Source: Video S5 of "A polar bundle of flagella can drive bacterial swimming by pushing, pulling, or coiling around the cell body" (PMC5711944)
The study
The authors use high-speed fluorescence microscopy to film the flagella of swimming Pseudomonas putida, a rod-shaped bacterium with a tuft of several helical flagella at one cell pole. They ask how the flagella are arranged and how they turn while the cell swims.

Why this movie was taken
It is an example of one swimming cell, recorded to examine the geometry of its flagella. The strain is KT2440 FliC S267C, whose flagellin carries an added cysteine so that the filaments can be labelled with Alexa 488 maleimide. Bright signal is the dye, shown in grey; the cell body is often faintly labelled too. There is one wide-field panel, taken close to the cover slip. The apparent slant of a helix depends on whether the cell lies above or below the focal plane. The file has 111 frames of 329 by 224 pixels; frame interval and scale are not given, and no clock or scale bar is visible in the frames supplied. The other bright patches are not identified.

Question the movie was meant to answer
How do the flagella lie relative to the cell body, and what are the handedness and turning direction of their helix?

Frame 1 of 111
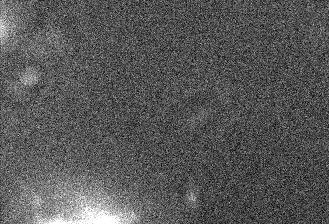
Pseudomonas putida swims by turning a tuft of helical flagella anchored at one cell pole. Each filament is a long polymer of flagellin, joined by a flexible hook to a rotary motor in the envelope that runs on ion flow across the inner membrane. Because the filament is a rigid helix, its rotation becomes thrust along the axis, while the cell body counter-rotates to balance the torque. Handedness and turning direction together set whether the tuft pushes or pulls. In work on this species, the tuft can trail behind and push, extend ahead and pull, or wrap around the body, so direction of travel alone does not reveal the arrangement. Here the added cysteine lets Alexa 488 mark the filaments themselves, so that their path relative to the body and the slant of their turns can be followed.

At this moment no swimmer can be read. Mid-field there is only a faint, elongated haze, which could be a labelled cell well out of focus, but neither a body outline nor any helical turns are resolved. The brighter patches at the edges are unidentified, perhaps stuck cells or dye-bearing clumps. Flagellar arrangement, handedness and rotation therefore remain open until a cell comes near the focal plane.

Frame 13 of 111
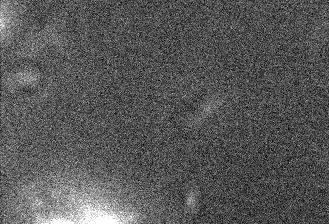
The mid-field object is probably a labelled P. putida cell or its flagellar tuft coming toward the focal plane while it already creeps forward. Its signal strengthens to more than twice its starting level, and its centre shifts toward its upper-right end by roughly a sixth of its visible length. That is slow for a swimmer, and at this depth drift or gentle flow could look the same, but the patches elsewhere do not move with it, which favours the cell's own propulsion.

The apparent length and tilt vary between frames, and the streak looks longest and clearest at the end. A turning helical tuft, with the body counter-rotating, could make the projected outline waver in this way. So could Brownian tilting, a small change in depth or simply noise in so weak a signal, and no regular cycle stands out yet.

Body and filaments cannot be told apart along the streak, and no successive helical turns are resolved from which to read handedness, so nothing yet shows whether flagella push, pull or wrap the body. The brighter patches look like stuck cells or dye-bearing material rather than swimmers.

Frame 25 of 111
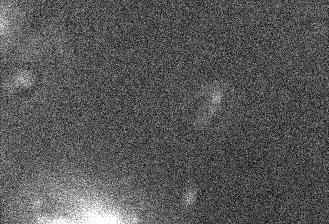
The bacterium is now swimming slowly while its labelled flagella turn in a regular rhythm. Its faint outline bows at the upper-right end, straightens and bows again about every three to four frames, and its centre advances steadily toward that end, by roughly a sixth of its visible length over the interval. A rod-shaped body should not bend like this, so the bowed outline probably includes flagellar filaments seen in projection. A repeating cycle favours motor-driven rotation, with counter-rotation of the body, over Brownian tilting.

The bow shows best at the leading end, while the trailing half stays blurred, so the leading half may lie nearer the focal plane. By the end, signal is concentrated toward the leading end with a dim tail behind it. That end could also carry more dye, and because it brightens only at one phase of the cycle it cannot yet be called the flagellated pole. The whole structure grows brighter, as expected if the cell is still approaching focus.

No complete helical turn is resolved, so push, pull or wrapping and handedness remain undetermined. With only three to four frames per cycle, the turning direction cannot yet be read either.

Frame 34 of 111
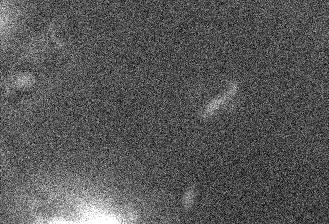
The bacterium keeps swimming slowly toward its upper-right end while its flagella turn, advancing by about an eighth of its visible length. The bowed or hooked outline returns every three to four frames, with a narrower streak between, so the rhythm seen before continues. Travel in one direction together with a steady cycle fits weak flagellar thrust better than Brownian motion, which would not repeat on schedule, although gentle flow could add to the displacement.

The long axis also swings by roughly 12 to 15 degrees toward the horizontal. Hydrodynamic interaction with the nearby glass could turn the cell, or more of the trailing half coming into focus could change the apparent axis. The trailing half becomes as bright as the leading half by the end, which weakens the idea of a fixed dye-rich pole and favours a helix turning through focus.

The final slight waviness probably comes from flagellar filaments, but separate turns and a body boundary are still unresolved, so arrangement, handedness and turning direction remain unknown.

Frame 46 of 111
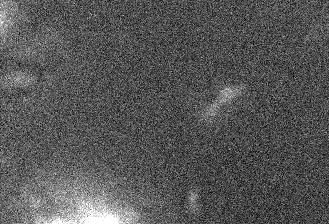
The flagella keep turning as a rigid curved structure, with a cycle of about three and a half frames, because the outline's curvature reverses and returns on that schedule. A trough, a bar, an arch and a nearly straight outline follow one another, and the same figures come back after seven frames, two turns later. This favours motor-driven rotation, with counter-rotation of the body, over random tilting. The curve is probably part of a flagellar helix seen in projection, now sharp enough along the whole structure to follow.

The bend appears to pass from the upper-right end toward the lower-left, by a little over a quarter of a turn per frame. Such a wave would push the cell toward the upper right, the way it has been travelling, although so coarse a sampling could reverse the apparent direction. Forward progress nevertheless fades after about frame 40 while the rotation continues, so thrust may now be resisted, perhaps by the glass.

Strands tilted clockwise from the long axis look slightly brighter than those tilted the other way. If they lie on the side facing the viewer the helix would be right-handed, and if on the far side left-handed; the bias is weak, so handedness stays open. The body and flagellated pole remain unidentified.

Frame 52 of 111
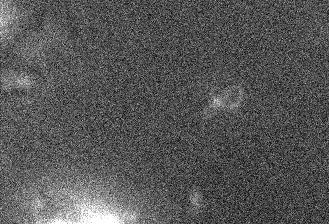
The bacterium's flagella have almost stopped turning. Up to the start of this interval the outline changed completely from one frame to the next; now one figure is held with little change, advancing by perhaps a sixth of a turn in six frames. The motors have probably slowed or paused, or rotation is being blocked, for instance by contact with the glass. The cell makes no forward progress while this lasts, as expected when the helix stops driving.

The standing figure is also sharper, because the filaments move less during each exposure. The upper-right half forks just after the start, then becomes a loop with a dim interior that is narrow at first and nearly round by the end. The other half persists as a short tail, and the brightest signal sits where tail and loop meet, probably where filaments overlap or bend along the light path.

The loop may be strands of the helix on opposite flanks of a dim body, both near focus, or several filaments separating as torque falls. Nothing here decides between them. The flagellated pole, handedness and arrangement remain open.

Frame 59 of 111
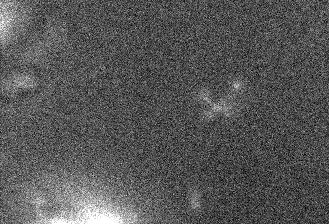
The flagella remain nearly stalled, then roll forward by part of a turn. The loop and tail hold their form for the first few frames while the loop grows. Then, over the last two or three frames, the loop opens on its upper side, a new arm appears to the upper left of the junction, and the figure ends as a ragged X with a separate bright spot at the upper right. The curve shifts toward the lower-left by about a sixth of a turn during this change, the same way the faster wave appeared to run.

A closed, surface-labelled body outline should not open like this, so curved filaments are the better reading of the loop. The X fits two strands of a helix on opposite sides of the axis, both near focus and crossing in projection. Filaments spreading apart while the motors idle could add to it. The bright spot is probably a bend where filament runs along the light path.

The cell gains no ground, consistent with helix and motors doing little work. A pause without collapse of the curved shape argues that the tuft stays gathered, though the body is not identified and handedness is still unresolved.

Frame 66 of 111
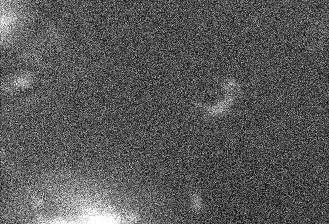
The flagellar helix is rolling slowly, at roughly one thirtieth of a turn per frame, about a tenth of its earlier rate. The lower-right arm of the X fades first, leaving an oblique bar and a separate spot to its left. The spot drifts outward and down, then joins the bar as a thin, fading arm, while the upper-right tip broadens into a hook. By the end the filaments form a trough rising into a crest, roughly one helical turn, perhaps wound around a dim body.

The figures change so little between frames that this motion can be followed directly: the curve moves toward the lower-left. That supports the direction inferred for the fast rotation, where sampling was too coarse to be sure, provided the motors have not reversed. It also weakens the idea of a loosely spread tuft, because one helix keeps its form as it rolls.

The cell makes no progress. The motors may be running slowly, or the tuft may be dragging on the glass. The left arm running down into the trough looks sharper than the rise beyond it, but whether that side is near or far is not shown, so handedness remains open.

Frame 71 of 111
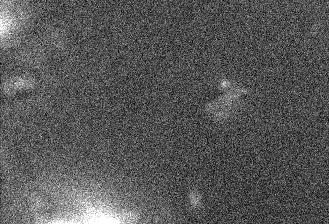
The flagellar helix is still rolling slowly in the same direction and begins to pick up speed. The trough-and-crest path breaks up: the thin left arm is lost first, then the link between the oblique bar and the upper hook weakens. In the last two frames the hook contracts to a compact spot and shifts toward the lower-left, while the bar sends a tip out to its right. The spot is probably a bend where filaments run nearly along the light path, and its shift is the crest of the helix moving along the axis.

The bar's lower end meanwhile broadens and dims, ending with a hint of two edges. These could be strands on opposite flanks of a faintly labelled body, filaments moving apart, or defocus. The helix has completed only about two thirds of a turn since it slowed, so the likeness to the earlier spot-and-bar figure does not mark a full cycle.

The cell has barely begun to move forward again. Whatever held back the rotation, a motor pause or a mechanical block, seems to be easing, although the frames do not show which it was. Handedness remains open.

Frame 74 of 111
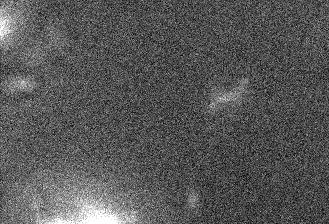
The flagella return to fast rotation. The figure changes much more between these frames than in the slow roll before, and by the last step the helix advances by about a quarter of a turn. The spot beside the bar first stretches into a short arm touching it, then merges with it as the brightest signal shifts inward, while the lower lobe of the broad end fades. The crest continues toward the lower-left as it speeds up, so the rotation has probably resumed in the same sense rather than reversed.

The cell ends as a single oblique, gently bent streak, upturned at its upper-right end, with faint haze along its upper-left flank that could be body or defocused filament. The filaments come through the slow phase still forming one curved path, which favours a pause or block in rotation over a lasting loosening of the tuft. The return of a blurrier outline fits filaments moving further during each exposure.

Motors regaining torque, or the tuft freeing itself from the glass, would look alike here. Body position and handedness remain open.

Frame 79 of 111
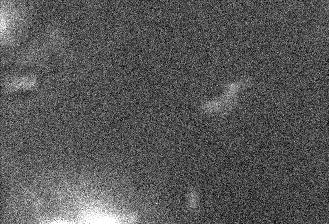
The flagellar helix is again turning steadily about its long axis, because a similar sequence of shapes appears twice. The gently bent streak bows, becomes a trough-and-crest path with a bright upper-right end, and flattens to a nearly straight streak; it then bows again and ends as a fainter trough-and-crest. The passes take three to four frames each, close to the rate before the slow phase, so the motors have regained nearly the same speed. A regular cycle favours motor-driven rotation over loosening or Brownian tilting.

The trough slides from the upper-right end toward the lower-left, and the crest follows. This is the direction the helix took while it rolled slowly enough to be followed frame by frame, which makes a reversal by undersampling unlikely. Such a wave should push the cell toward the upper right; it shifts only slightly that way over these few frames, so thrust is weak or resisted.

Wave direction fixes only the combination of handedness and turning sense, not either alone. Body and flagellated pole remain unidentified.

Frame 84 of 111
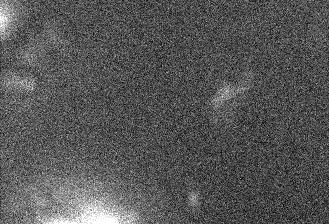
The flagellar helix keeps turning, at close to four frames per turn. The trough-and-crest path becomes an arch, a straighter bar with a broad lower-left end, then a deep trough, before the knotted and arched forms return in the same order. The crest and then the trough shift toward the lower-left by about a quarter turn per frame, continuing the earlier wave.

Such a wave should push the cell toward the upper right, and it is indeed edging that way, by only a few hundredths of its visible length per turn. That is too slow to see from one frame to the next, and it points to weak or resisted thrust rather than firm attachment. If the helix is left-handed, this wave means counterclockwise turning viewed from the lower-left end, which is clockwise viewed from the leading end; handedness is not shown in these frames.

A dim lobe below the lower-left arm at the end could be a separate filament or the defocused body. The body and flagellated pole remain unidentified, leaving push, pull or wrapping undecided.

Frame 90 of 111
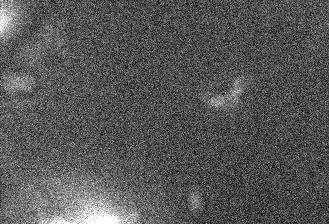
The flagellar motors seem to be holding a steady speed, because the helix runs through almost exactly the same set of shapes again. An arch with a dim lobe flattens to a gentle bow, deepens into a trough rising to a crest, and tightens into a knotted bar; the arch, bow and trough then return four frames after their first appearances. The crest again shifts inward from the upper-right end, so the wave still travels toward the lower-left.

The crisp trough also makes undersampling less likely, since several turns within one exposure should smear the filaments into a filled envelope, though the exposure time is unknown. The second trough is broader and loses its upper hook, probably through slight defocus or tilt.

The dim lobe returns only weakly with the arch, so it is more likely an out-of-focus part of the helix than a fixed body. The cell continues to edge toward the upper right by a few hundredths of its visible length per turn, against the wave, as a weakly propelled swimmer should. Body position and handedness remain unresolved, so the turning sense does too.

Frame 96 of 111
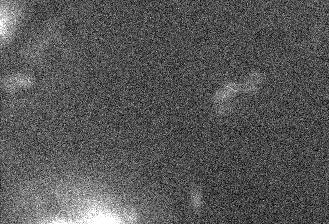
The flagellar tuft is still turning at a steady rate and carrying the cell slowly forward. The trough, knotted bar and arch each return after four frames. From the first trough through the next two frames, the crest slides from the upper-right end to the lower-left arm, and a second crest then begins the same path. This is about a quarter turn per frame; three quarters of a turn the opposite way would give similar pictures, but it would require the helix to have reversed since its slow roll.

The cell sits farther toward the upper right with each cycle, by about a twentieth of its visible length. A wave running to the lower-left should push it that way, so firm attachment is unlikely. The advance is much smaller than the helix's wavelength, so most of each turn is lost as slip against the fluid, perhaps with drag from the nearby glass.

The lower-left end forks midway and carries a dim lobe at the end, which could be a defocused part of the helix, a separate filament or the faint body. With the body unlocated, push, pull and wrapping remain open, as does handedness.

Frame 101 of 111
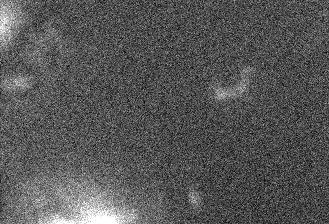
The flagellar helix keeps its steady rotation through another cycle. A shallow trough deepens, with a raised lower-left arm, becomes an oblique bar, then an arch, and returns to a shallow trough four frames after it first appeared. The trough moves toward the lower-left and runs off that end, and a new crest follows it inward from the upper-right, so the wave direction is unchanged.

Within this single cycle the forward step is too small to separate from the changing outline, but it does not undo the slow advance toward the upper right seen over the preceding turns. Weak or resisted thrust is therefore still a better reading than tethering.

When the arch returns, its lower-left arm curves downward continuously, roughly where the dim lobe lay, favouring a defocused stretch of helix over a separate filament or body. No body outline is distinguishable, so push, pull or wrapping, handedness and true turning sense stay open.

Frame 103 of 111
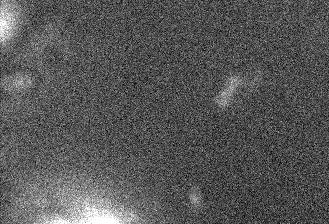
The flagellar helix advances through about another half turn at an unchanged pace, with a curved trough becoming a broader, shallower trough and then an oblique bar. The arm rising out of the trough slides toward the lower-left in two roughly equal steps, while the lower-left arm shortens and is lost. That continues the wave in the same direction as before.

At the bar stage a faint patch appears beyond its upper-right end, separated by a dim gap. It is probably the next stretch of helix, joined to the bar by filament passing out of focus, though a defocused body or a separate filament would look similar. The bar itself, which leans counterclockwise from the long axis, is brighter than the stretch beyond it, so the strand with this slant now lies nearer focus. If that is the side facing the viewer the helix is left-handed; if the far side, right-handed, and this view alone does not show which. Two frames are too few to judge forward progress.

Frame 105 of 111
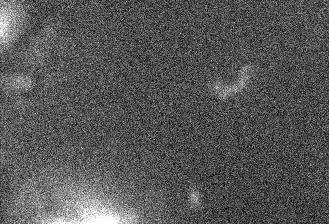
The flagellar helix turns through about another half cycle and brings the next stretch of filament into view, so the tuft is still rotating at its steady pace. The faint patch beyond the bar becomes a continuous upper-right arm as an arch forms, then steepens into the rising side of a trough. That makes a defocused body or separate filament a less likely source of the patch; it was probably the same helix passing through focus.

The crest at the bar's upper end moves to the top of the arch, then to the short lower-left arm, in roughly equal steps. The trough follows it as the arch's downward arm disappears. The arch and trough again return four frames after their earlier appearances, with the wave still running toward the lower-left.

Two frames cannot show the cell's slow travel, which lies within the change of outline, so they neither support nor weaken weak propulsion. The body's position remains unresolved, and handedness and true turning sense still depend on which side of the helix is in focus.

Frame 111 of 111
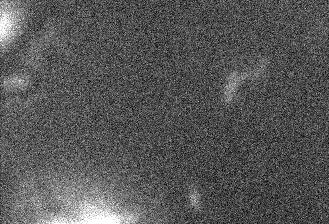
The flagellar helix completes another one and a half steady turns, so its motors show no slowing, reversal or loosening of the tuft as the recording ends. The trough, bar and arch each return after about four frames, and the crest again moves from the bar's upper end, through the arch, to the lower-left arm. The cell also moves forward: the last arch lies farther toward the upper right than the one a cycle before, by roughly a tenth of the visible length, faster than its average.

In the last bar and arch, filament crossing the axis steeply is brighter than the shallow stretch leading upper-right, so the steep strand lies nearer focus. As the cell first came into focus, the bias was weakly the other way. A helix shows opposite slants when its two sides are in focus in turn, and a cell arriving from the fluid above would show its lower side first and its upper side later. On that reading the steep strand is the upper side and, if the image is an unmirrored view from above, the helix is left-handed. It would then turn counterclockwise viewed from its lower-left end, clockwise viewed from its leading end.

The early bias is slight, so this is probable rather than settled. With no distinguishable body, push, pull or wrapping cannot be decided from these frames.

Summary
*P. putida* swims by turning polar flagella whose helical filaments convert motor torque into thrust, while the body counter-rotates. In frames 1–46 the labelled structure comes into focus. From about frame 14 it bows and straightens with a cycle near 3.5 frames, and it advances by a little over half its visible length before stalling at about frame 40. At frame 47 rotation almost stops: until about frame 72 the helix rolls through only about one turn, at roughly an eighth of its former rate, and the cell gains almost no ground. The forks, loops and crossings of this phase are largely one slowly rolling helix, sharper because it moves less. Fast rotation resumes at frames 73–74 and continues, at a little under four frames per turn, to frame 111, while the cell advances by another two fifths of its length.

The wave runs toward the lower-left in the fast phases and in the slow roll, where it can be followed frame by frame. Travel is the opposite way, as propulsion requires, while neighbouring patches do not share it. Reversal by undersampling and firm attachment are therefore unlikely; gentle flow could still contribute.

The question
Mostly answered, with help from the authors' description. A rotating helix is well supported. No body is visible beyond either end, and the loop of frames 47–57 could be filaments on both flanks of a dim body. This fits the authors' label for the movie, swimming in wrapped mode, but the frames alone do not prove it.

For handedness, the strand tilted clockwise from the axis is slightly brighter in frames 32–46, giving a right-handed appearance, and the opposite strand is clearly brighter in frames 101–111. The authors note that a left-handed helix looks right-handed when the cell is above focus and left-handed when below, and that cells here enter focus from above. The change of slant therefore fits a left-handed helix. With the wave toward the lower-left, it turns clockwise viewed from the leading, upper-right end. I am fairly confident of the late slant, less of the early one. In other work on this species, wrapped and pulling modes are assigned to clockwise motors (PMC9765564), but the flagellated pole is not identified here, so the motor's own sense is not read from this movie.

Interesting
First, rotation nearly stops for about 26 frames and resumes in the same direction at nearly the same rate. Pauses of motor rotation are reported between swimming modes in such bacteria (PMC9021275), yet here the same motion returns afterwards. The motors may have paused together, or the tuft may have caught on the glass; forward progress faded a few frames before rotation slowed, which hints at the latter. I am sure of the slowing, unsure of its cause. Repeating the recording far from any surface would separate these.

Second, the cell advances only about one-twentieth of a wavelength per turn from frame 74 onward. In the paper's other wrapped example the wave also runs rearward, but the cell gains about a sixth of a wavelength per turn. Wall drag or residual contact could explain the difference. I am fairly sure of the ratio, unsure of the cause. Tracking cells at measured heights, with membrane dye marking the body, would test it.

Third, the tuft keeps one curved form through the slow phase, although the paper's descriptions of pushing cells mention bundles partly disassembling at stops. Winding around the body might hold filaments together when torque falls. My confidence is low, since focus hides some strands. Two-plane imaging of stops in wrapped and pushing cells would show whether the arrangement matters.

